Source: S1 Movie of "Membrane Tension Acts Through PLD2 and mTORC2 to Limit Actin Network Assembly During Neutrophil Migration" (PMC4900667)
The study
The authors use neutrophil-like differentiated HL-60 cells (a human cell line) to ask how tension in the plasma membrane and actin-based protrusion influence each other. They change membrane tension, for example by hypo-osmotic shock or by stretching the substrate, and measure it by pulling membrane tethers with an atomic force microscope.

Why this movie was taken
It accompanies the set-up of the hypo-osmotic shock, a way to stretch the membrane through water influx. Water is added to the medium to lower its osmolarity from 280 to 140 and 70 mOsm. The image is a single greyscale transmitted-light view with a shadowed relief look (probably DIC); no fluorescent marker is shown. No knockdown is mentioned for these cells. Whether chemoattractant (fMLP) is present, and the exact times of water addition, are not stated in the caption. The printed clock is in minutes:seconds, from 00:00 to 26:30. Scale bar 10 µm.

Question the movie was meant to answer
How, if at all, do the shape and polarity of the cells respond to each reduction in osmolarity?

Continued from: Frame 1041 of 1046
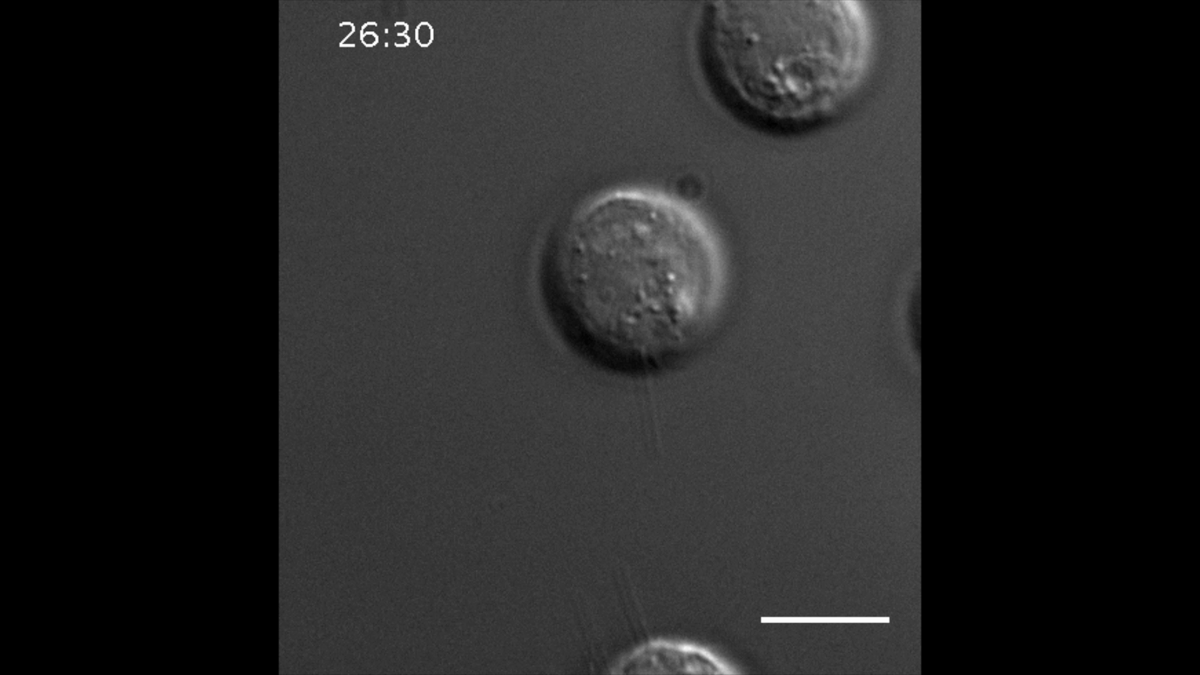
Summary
Polarised HL-60 cells are thought to migrate by pushing a thin front with Rac-driven branched actin while myosin II contracts the rear, with membrane tension helping to keep one front dominant. At 280 mOsm (00:00-07:00) the central cell loses side arms, turns and reverses, rebuilding a front within a minute or two each time. At 140 mOsm (from about 07:10) the cells respond together but briefly. By 07:40 the central cell's ruffles, knot and wrinkles smooth out; its front collapses by 08:20, with a bleb-like bulge, as its tail spreads. The upper cell reverses in the same minute. Front competition then resumes, with a new fan at 10:50, two more reversals and one broad, smooth lamellipodium by 17:20. At 70 mOsm (from about 17:30) the central thin sheet is largely gone by 18:10 and the front a small knob by 19:00. The upper cell rounds by 19:40 and the central cell by 20:30-22:00. Both stay round and front-free to 26:30. Water influx has probably exhausted the membrane reserve and raised tension against actin assembly, though neither tension nor volume was measured.

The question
The movie answers this partly. At 140 mOsm the cells smooth and reverse within about a minute, then regain ruffled, polarised fronts without lasting rounding (frames 425-687, for example 443 and 519). At 70 mOsm they lose their fronts and round up (frames 811-1041). The shared timing and more than seven front-free minutes in the central cell separate the 70 mOsm response from ordinary reversals. The 140 mOsm response is less certain, because baseline reversals look similar; its support is that two cells turned together just after the dilution. Abrupt changes in background brightness place the additions probably in the 10 seconds before 07:10 and before 17:30. Few cells are visible, the lower one only in part. The steps are sequential, with no mock addition or return to 280 mOsm. Cause and reversibility therefore remain open: tension, cytoplasmic dilution, lost adhesion or injury could contribute.

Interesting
1. Membrane reserve could set the threshold between the two steps. Human neutrophils carry about 85% more membrane than their volume needs (PMC6471475), and about 65% of HL-60 volume is osmotically active (PMC11219036). Without volume recovery, a sphere would then need roughly 40% more area at 140 mOsm but about 105% more at 70 mOsm, beyond that reserve. This is a guess that borrows values from other cells. Measuring volume and tether force in the same cells at intermediate osmolarities would test it.

2. A round bulge, probably a bleb, appears on the collapsing front just after the first dilution (07:50-08:10), yet the cells rounded at 70 mOsm show no obvious blebs. Membrane-cortex attachment may hold, or cortical contractility may be too low to drive blebs. I am moderately sure of the absence, since small or out-of-plane blebs could be missed. Imaging membrane and actin in three dimensions, with ezrin or myosin inhibition, would test this.

3. Granules look more separated and change position in the rounded central cell, and the upper cell holds a ring-like, possibly vacuolar structure at 26:30. Diluted, more fluid cytoplasm or swollen organelles could explain these; confidence is low from one focal plane. Particle tracking, endosome and lysosome markers, a viability dye and washout to 280 mOsm would separate fluidisation, vacuolation and damage.

